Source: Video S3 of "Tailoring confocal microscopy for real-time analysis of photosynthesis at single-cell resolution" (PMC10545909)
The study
The authors adapt a confocal microscope, adding LEDs for actinic light and saturating pulses, to measure chlorophyll fluorescence and photoprotection (NPQ) in 3D in single cells and plastids of moss, photosymbiotic plankton and leaves.

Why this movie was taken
NPQ measurements last several minutes, so how plastids appear over such a time in a conventional microscope matters. A filament of Physcomitrium patens is filmed with an upright Leica DM6 B optical microscope (20x/0.50 objective, 450 nm excitation filter), not the confocal setup. Bright field (gray) is overlaid with chlorophyll fluorescence (red, marks plastids). Single view; genotype, cell type and any added treatment are not stated. Images are 30 s apart, played at 2 per second; the clock, probably min:s, reads 08:07 at the end. Stated image size is 342.58 × 256.89 µm, but this file may be cropped or rescaled. The file seems to open with a graphical summary card, which is not data.

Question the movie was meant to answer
Where are the plastids in the filament, and do their position and visibility change or stay the same during the recording?

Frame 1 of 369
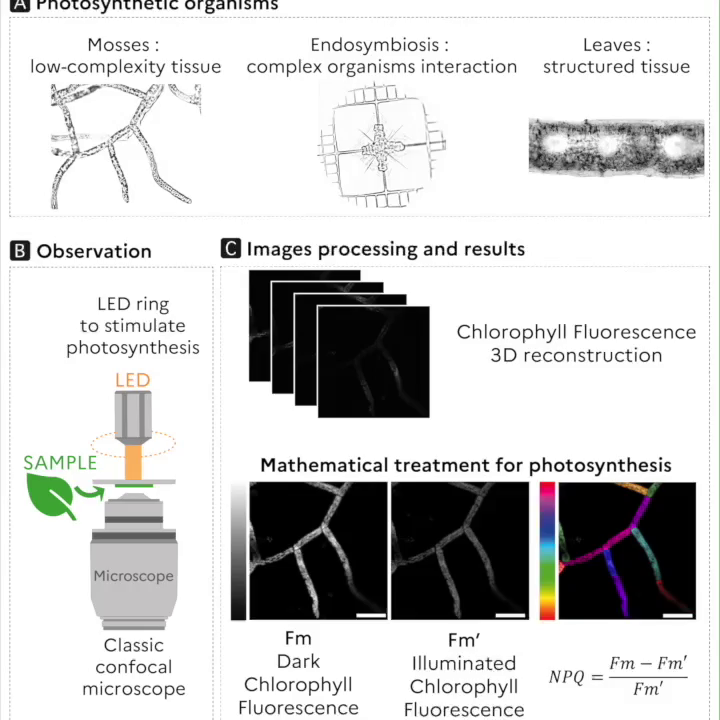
Physcomitrium patens grows as branching filaments one cell wide, so each cell can be viewed almost without overlying tissue. In moss filaments generally, many chloroplasts sit in a thin layer of cytoplasm around a large central vacuole. Their chlorophyll absorbs light, and the energy goes to photochemistry, heat or fluorescence. Under excess light, lumen acidification engages the proteins LHCSR and PSBS, along with zeaxanthin, to raise heat loss. This lowers maximal fluorescence from Fm to Fm′, which NPQ quantifies.

That calculation compares images taken minutes apart, so a plastid that moves or turns between them could mimic a change in quenching. Moss chloroplasts can relocate along microtubules and actin, gathering in weak light and avoiding strong light, with phototropins sensing blue. The 450 nm excitation could therefore itself provoke movement, and the recording asks whether plastids stay put and visible over about eight minutes.

The living filament has not appeared yet: this frame is the study's summary card, so the cells' starting state cannot be read. Its example moss is dimmer at Fm′ than at Fm, as quenching predicts, and its NPQ map differs between neighbouring cells, but those are separate confocal results.

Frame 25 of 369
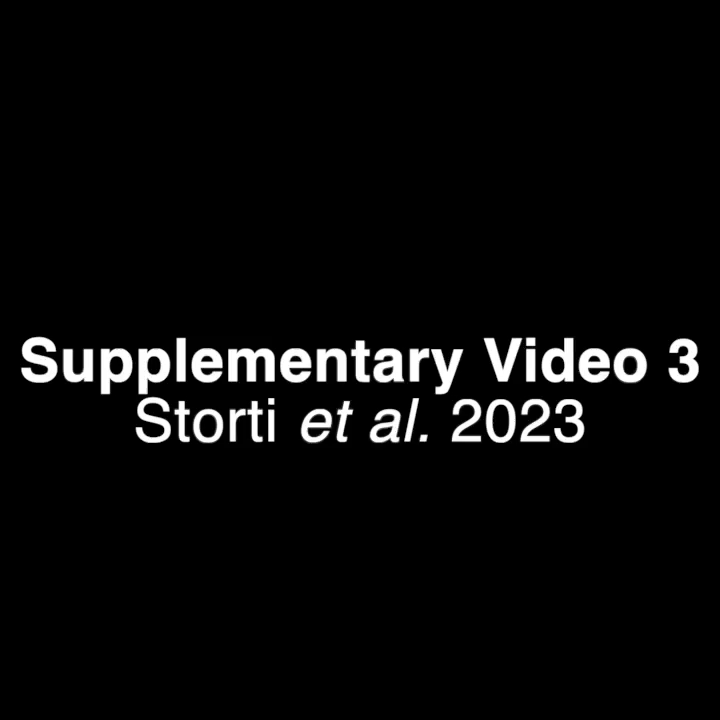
The moss filament has still not appeared: the summary card has simply given way to a title card, so nothing can yet be said about where its plastids sit or whether they move. The example moss on the summary card stayed identical while it was displayed, as a still figure should, and carries no information about plastid motion.

When the filament does appear, two processes will need separating. A plastid that relocates should shift relative to its own cell walls and neighbouring plastids, whereas quenching or bleaching should dim it in place. Because this is a widefield view, a plastid could also fade simply by leaving the focal plane as it follows the curved cell cortex. The bright-field outline of the walls will provide the fixed reference for telling plastid movement from drift of the whole filament.

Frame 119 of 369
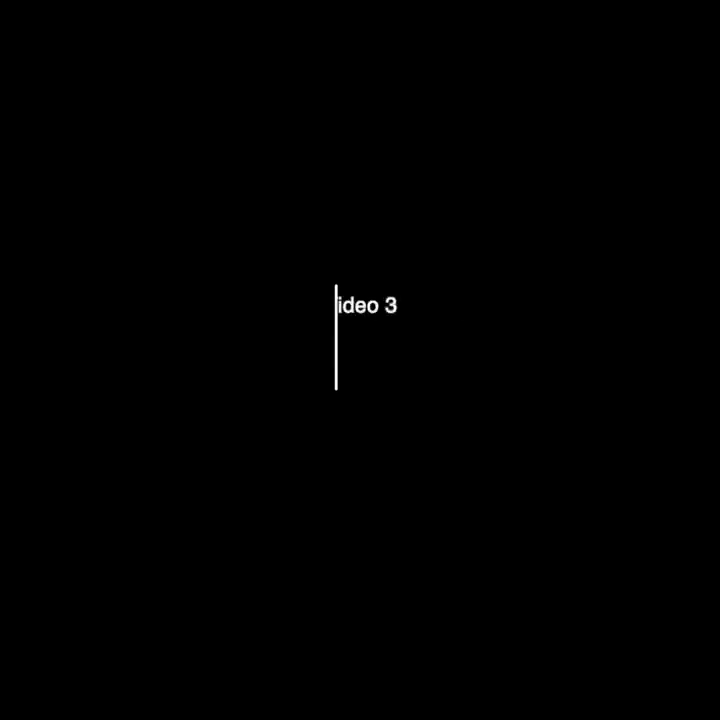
The moss filament has still not appeared. Only animated title lettering has been shown since the last note, so the plastids' positions and brightness remain unknown, and none of this stretch counts toward the roughly eight minutes of recording.

The 30 s sampling suits the process being tested. In land plants generally, chloroplasts relocating under blue light creep at roughly a micrometre per minute, sometimes faster, so a directed move should build up over several images as a steady shift relative to the cell walls. Small back-and-forth displacements would more likely reflect cytoplasmic jostling. NPQ also develops within minutes, so timing alone will not distinguish quenching from movement, and position will have to be read alongside brightness.

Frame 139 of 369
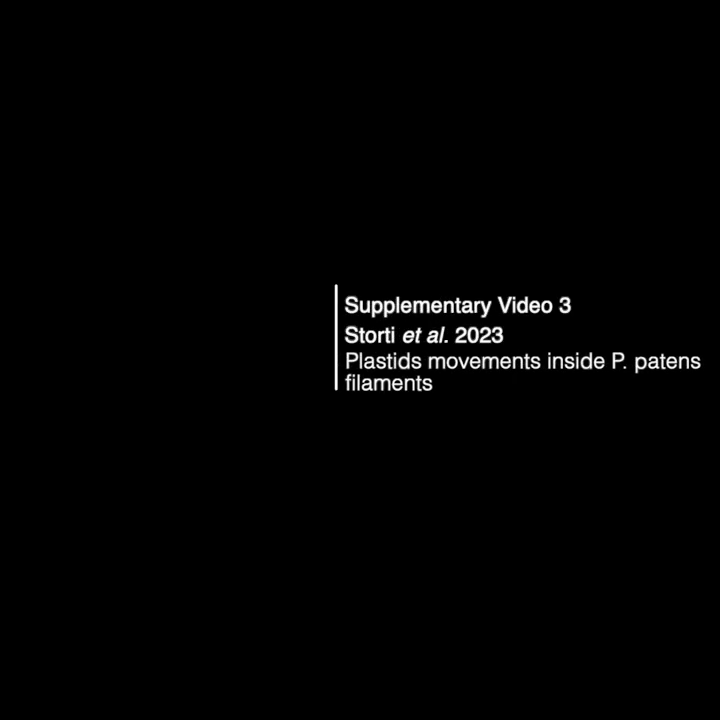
The moss cells are still not in view, so their plastids have shown neither movement nor stability yet. The completed title reads "Plastids movements inside P. patens filaments", which tells us the authors consider movement the subject, but it is a label and not an observation, and it does not say how far, how fast or in which cells the plastids move.

If plastids do move, the pattern will matter. In moss generally, a directed response to blue light would send many plastids of a cell toward the same kind of position, such as the side walls when avoiding strong light. Independent shuffling of single plastids would instead suggest ordinary cytoskeletal transport or cytoplasmic motion. Either would upset a pixel-by-pixel NPQ calculation, but only the first would point to a light response, and without a dark or weak-light control even that would remain an inference.

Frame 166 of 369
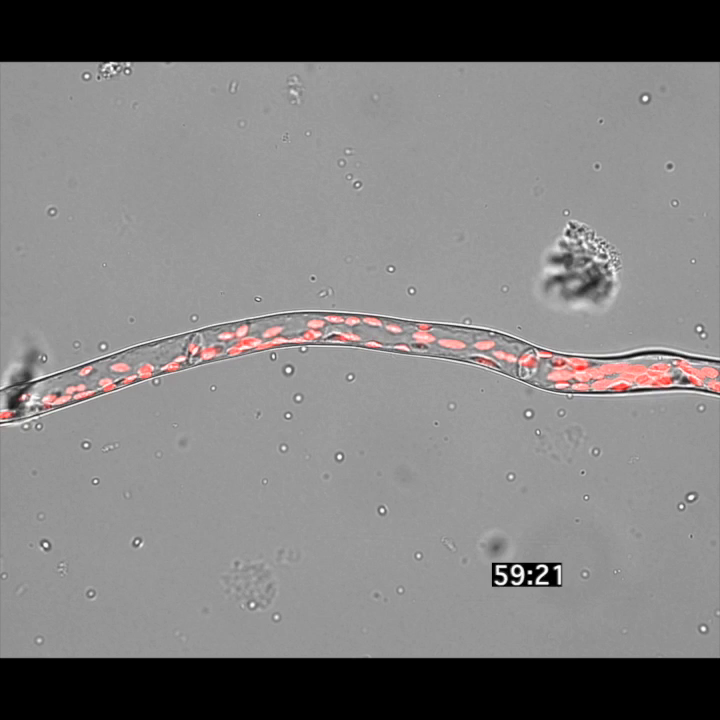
The moss filament is now visible, and its neighbouring cells carry very different plastid loads. Between two cross walls, a long cell holds well-separated, lens-shaped plastids, some edge-on along its side walls and others apparently over its upper or lower cortex, with clear areas that are probably vacuole. Beyond the narrowing at one cross wall, the next cell's plastids are packed almost edge to edge. The sparse, spindle-like plastids suggest caulonema character, but cell type is not stated.

In the cell on the other side, more plastids lie along one side wall; a single image cannot show whether this is light avoidance or its ordinary layout. Several plastids fluoresce weakly beside bright neighbours. The weakest ones, near the long cell's lower wall, are also dark in bright field, which suggests they lie out of focus and need not differ in physiology. The clock reads 59:21, but it advances one count per movie frame, so it times playback; elapsed time has to come from the 30 s image spacing. This is the baseline; no movement can be judged yet.

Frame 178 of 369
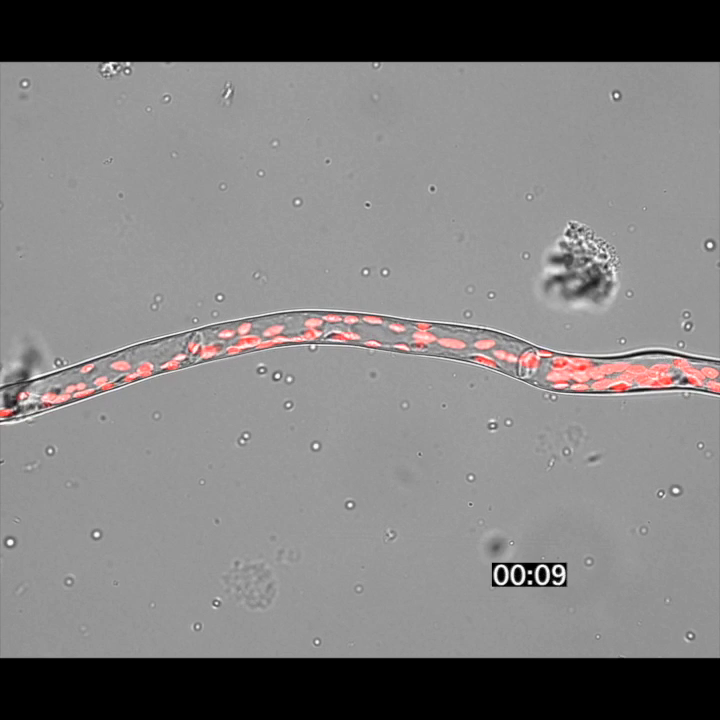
Over this step the plastids hold their overall layout but several creep lengthwise, in both directions along the same wall. In the long cell, one plastid on the upper side moves about 1.3 µm toward the narrowed cross wall, while three neighbours nearer the cell's middle move 0.7–1 µm the other way. Both cross walls keep their positions along the filament, so these lengthwise moves are not drift. The filament does bend sideways a little, by about 0.7 µm in the sparser cell. The opposing moves probably reflect separate cytoskeletal transport or local jostling, with no cell-wide shift toward the walls.

Chlorophyll fluorescence becomes more visible in all three cells, its area growing by about a tenth in the long and sparser cells and rather less in the packed one. A side-wall plastid near the narrowed cross wall that was dark in the first image gains most, without relocating. A small change in focus could bring such plastids into view; a real rise in fluorescence at the start of illumination cannot be excluded.

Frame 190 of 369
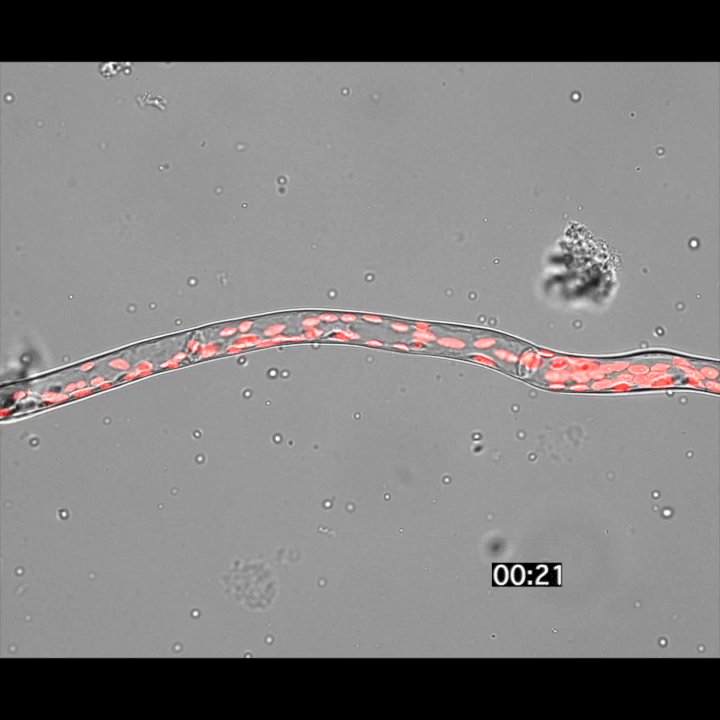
Plastids are creeping individually along the cell cortex, and this 30 s step strengthens the case against a coordinated light response. In the long cell, three neighbours below the upper side wall shift about 1–2 µm away from the narrowed cross wall, while another farther along the same wall moves a similar distance toward it. Opposite motion along one wall argues against bulk flow of the cytoplasm or filament drift; separate cytoskeletal transport or local jostling is more likely, though the frames cannot separate them.

In the packed cell, several plastids midway along its visible stretch now show distinct oval outlines with gaps between them, where they previously overlapped. They have probably slid or tilted relative to one another, perhaps with a slight change in depth. No general dimming accompanies this. Crowding makes even such small moves matter for NPQ, because overlapping plastids contribute to the same widefield pixel.

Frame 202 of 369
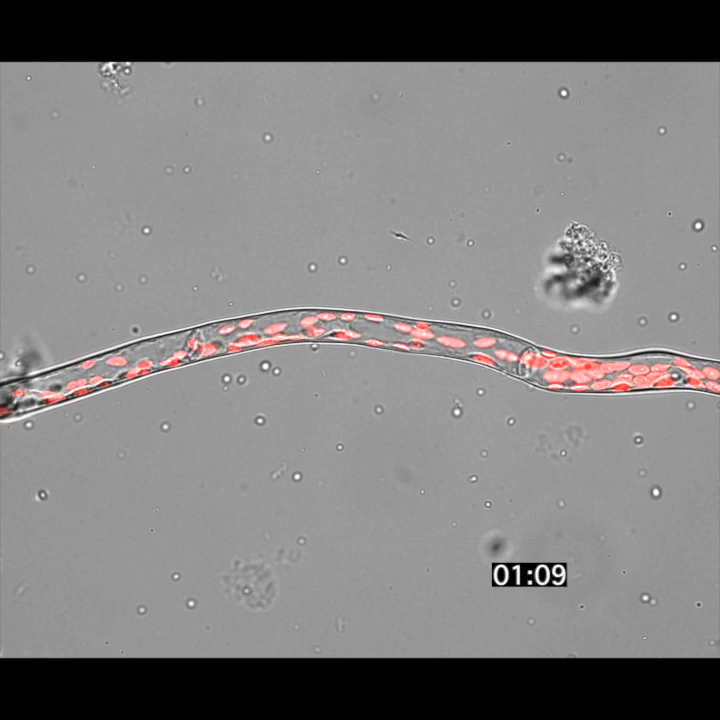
Plastids keep moving independently over this 30 s step, and several hold a steady course. Along the upper side of the long cell, one plastid moves about 1 µm toward the narrowed cross wall, while three nearer the cell's middle move 0.5–1 µm the other way. All four have kept the same direction for three steps running. Such persistence favours directed cytoskeletal transport over random jostling, and the opposing directions argue against bulk streaming, which would carry neighbours together. Persistence of this kind is not itself a light response, since no cell's plastids share a direction.

In the packed cell, fluorescence now bridges part of the clear gap between the plastid at the cross wall and the main cluster. A plastid has probably slid or tilted into that space, although a change in focal depth could also reveal one already there. In the sparser cell, lower-side plastids draw together or darken, partly because this end of the filament swings sideways by about 0.9 µm. Plastid fluorescence shows no general dimming, so nothing here suggests widespread quenching or bleaching.

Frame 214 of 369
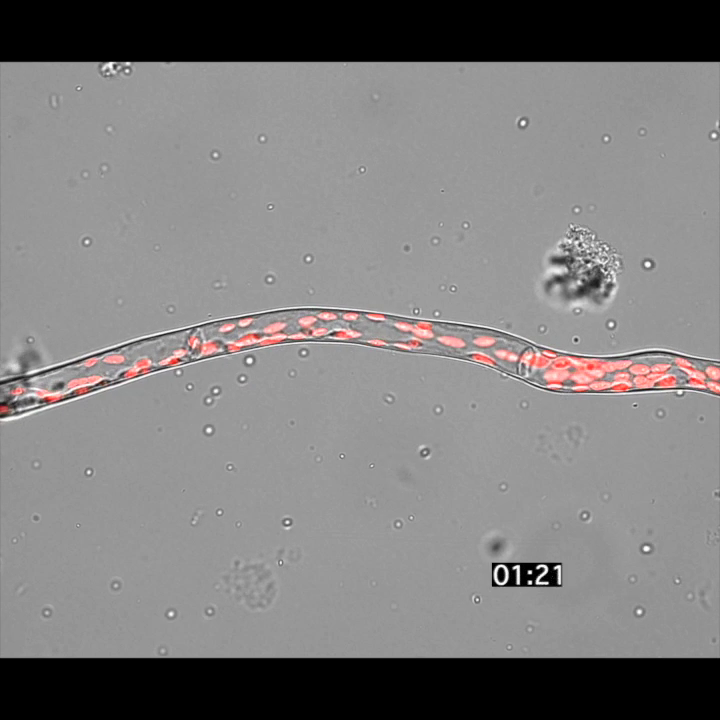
Pairs of plastids are changing their spacing while most of the population holds its place, so the cells are still making local adjustments rather than a shared relocation. Near the middle of the long cell, the plastid that has been retreating from the narrowed cross wall moves another 0.8 µm that way, while the one below it swings toward that wall, and a gap opens between them. Farther along, an upper plastid that had been retreating reverses and moves about 1.2 µm toward the wall. In the sparser cell, by contrast, two previously distinct plastids now look nearly continuous. These moves fit separate cytoskeletal pulls in the thin cortical cytoplasm. The apparent joining is probably overlap or contact, since fusion or division cannot be established from one image.

The packed cell's main cluster barely changes, including the fluorescence beside its cross wall, perhaps because crowding restricts sliding. A clear space is now visible farther along, but a suspended particle probably obscured it before. Chlorophyll fluorescence shows no general dimming. Overlap such as that in the sparser cell would still blur single-plastid NPQ in this widefield view.

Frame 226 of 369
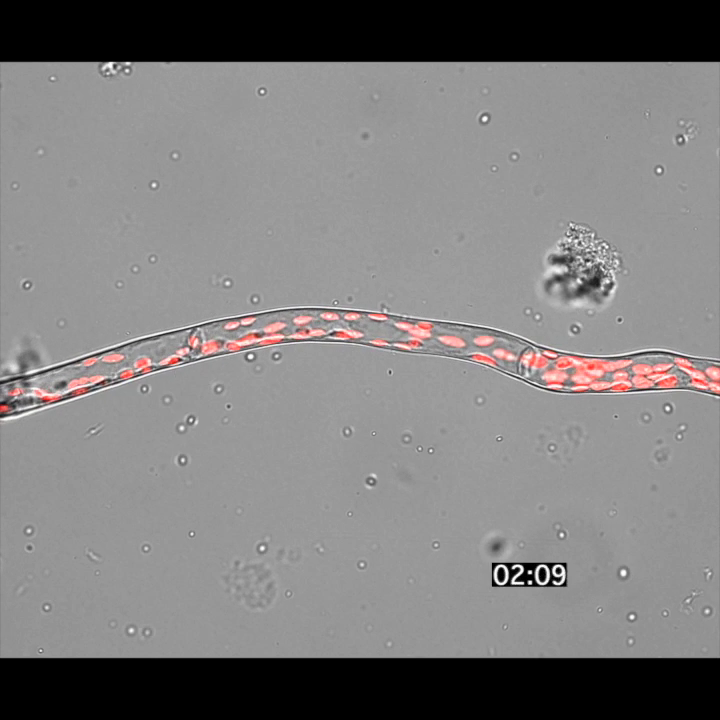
Plastids along one side of the long cell keep moving in opposite directions. Midway along that cell, an upper plastid shifts about 2 µm away from the narrowed cross wall, while its neighbour on the cross-wall side moves 1 µm the other way, widening the gap between them. Two plastids nearer the cell's opposite end move 1–2 µm toward the narrowed wall. The retreating plastid has now gone the same way for five steps in a row, almost 6 µm in two and a half minutes, which favours directed cytoskeletal transport over random jostling. Which tracks it uses cannot be seen; P. patens chloroplasts can move on both microtubules and actin [PMC4853393].

In the sparser cell, the pair that looked nearly continuous is clearly separate again, supporting temporary contact or overlap rather than fusion. Most plastids near the narrowed wall hold position, while a few within the packed cell slide or tilt slightly. Chlorophyll fluorescence shows no general dimming, and no cell shows a shared relocation.

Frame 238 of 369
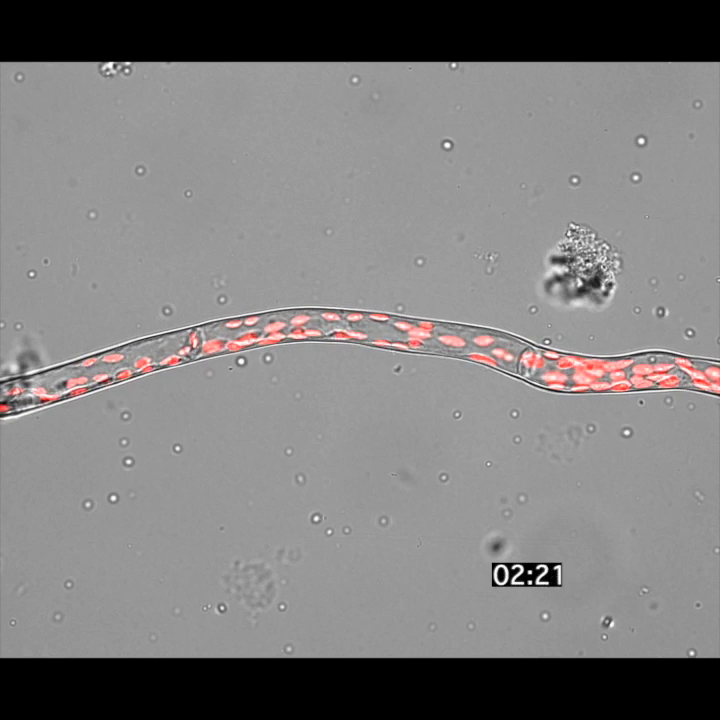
Plastids keep travelling individually in this step, and some hold their direction well. In the long cell, the upper plastid near the middle moves another 1.1 µm away from the narrowed cross wall, its sixth step in that direction, for a total of about 7 µm in three minutes. A side-wall plastid near the narrowed wall also slips about 1 µm that way. Meanwhile, one of the pair nearer the cell's far end and another upper plastid beyond the retreating one each move 1.1–1.4 µm toward the narrowed wall. Sustained courses in opposite directions point to directed transport of single plastids, rather than jostling or bulk flow.

The clearest change is in the sparser cell, where the last of a close lower group slides about 2 µm toward the long cell, leaving a distinct gap. A change in tilt or depth may exaggerate that distance. In the packed cell, a few plastids become easier to separate, although the cluster stays put. Chlorophyll fluorescence shows no general dimming, and no cell's plastids collect along one wall.

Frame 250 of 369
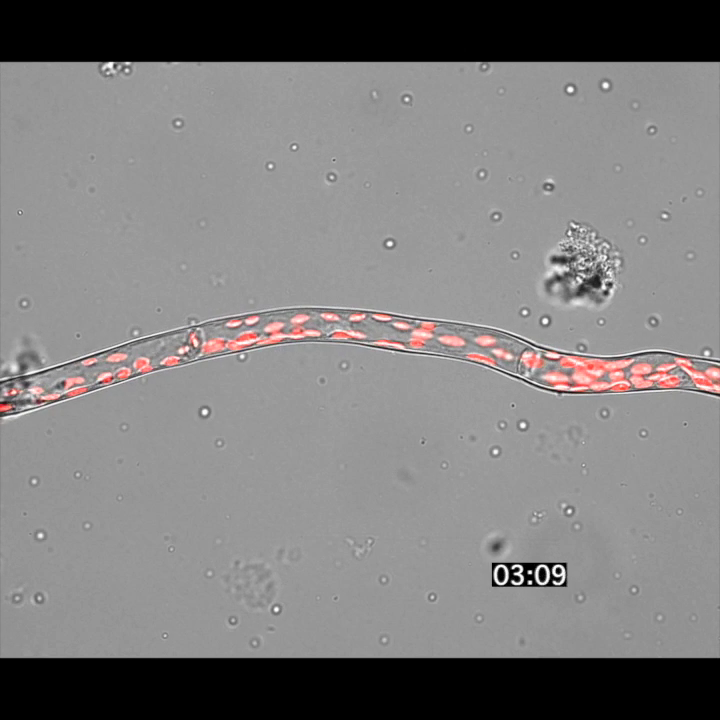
Plastids again creep along the cortex, and a shared tendency appears in part of the long cell. In its upper cortex, two adjacent plastids shift about 1.1 µm toward the narrowed cross wall and keep their spacing, and several upper and mid-width plastids nearer that wall move 0.7–1.3 µm the same way. Two side-wall plastids on the lower side slip about 0.8 µm in the opposite direction, and the long-retreating upper plastid pauses. Plastids on one side may share aligned cytoskeletal tracks or a slow local flow of cytoplasm, but opposite motion on the lower side still argues against one-way streaming of the whole cell.

In the sparser cell, an upper plastid and a lower one each advance about 1.7 µm toward the long cell. The lower one closes in on the plastid ahead and pulls away from the one behind, so spacing there is being reshuffled. Plastids nearest the narrowed wall barely move, and the packed cluster changes only in how a few plastids overlap. Chlorophyll fluorescence shows no general dimming, and no cell gathers its plastids along one wall.

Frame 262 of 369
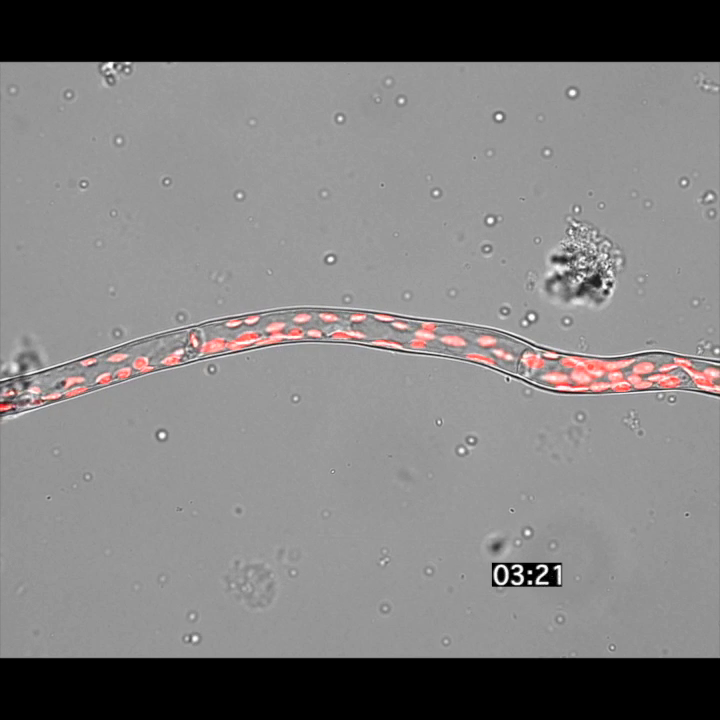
Plastids in all three visible cells again make small, separate adjustments. In the long cell's upper cortex, the plastid that retreated from the narrowed cross wall for three minutes has reversed and moves about 1.1 µm back toward it, closing on its neighbour. Three plastids stacked across the cell's width nearer that wall also move 0.5–1.2 µm toward it, while two on the lower side slip about 0.7 µm the other way. The pair that travelled together last time slows to about 0.5 µm. Runs of several steps, pauses and reversals are what intermittent cytoskeletal transport predicts; a single steady stream would not reverse one plastid alone.

The sparser cell changes most at the cross wall it shares with the long cell. There, a small plastid slides about 2.5 µm away from the wall and meets the next one along, although tilt or depth could contribute. In the packed cell, an oval plastid beyond the main cluster creeps about 1 µm, widening a gap, while most crowded neighbours hold their places.

The plastids still show no general dimming and no collective move to one wall. Even so, micrometre shifts could misalign plastid edges in a pixel-by-pixel NPQ calculation.

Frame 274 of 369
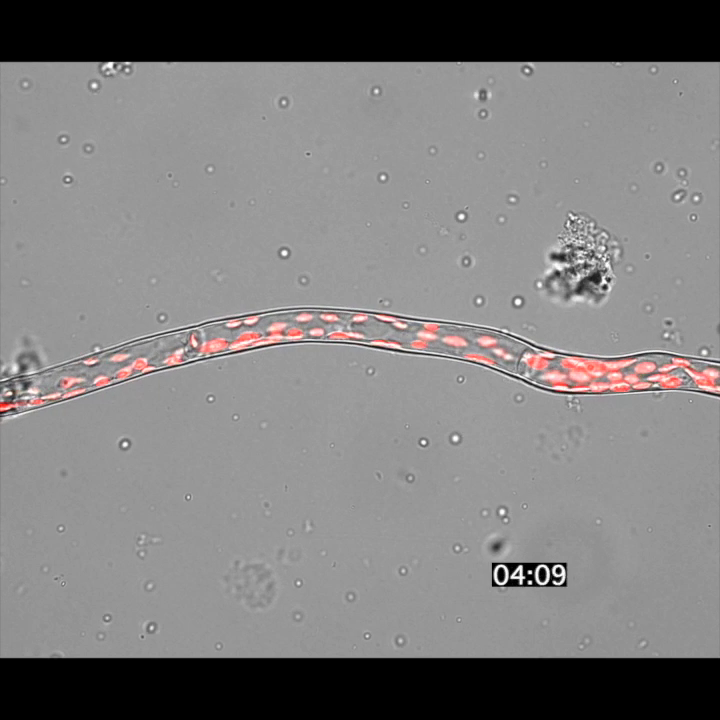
Plastids along the long cell's upper side show a weak common drift in this step: several creep about 1 µm toward the narrowed cross wall, while both cross walls stay put. A slow local flow of cortical cytoplasm, or transport along aligned cytoskeletal tracks, could carry them together. Lower-side plastids hardly move or slip slightly the other way, so the whole cell's contents are not streaming in one direction. Partway along, an oval plastid moves off its lower-side neighbour, widening the gap between them.

In the packed cell, the plastid beside the cross wall looks broader and sits about 1–2 µm farther from the wall, while a smaller one above it edges toward the wall. The broadening probably reflects tilt or depth, since growth is unlikely within 30 s. In the sparser cell, chlorophyll fluorescence appears in a mid-width body that was dark and unlabelled before, while the pair beside it turns paler. That body is probably a plastid coming into focus as its neighbours leave it, rather than one travelling across. Upper plastids there also look thinner and fainter. Some plastids gain signal while others lose it, so a change of focal depth explains this better than quenching.

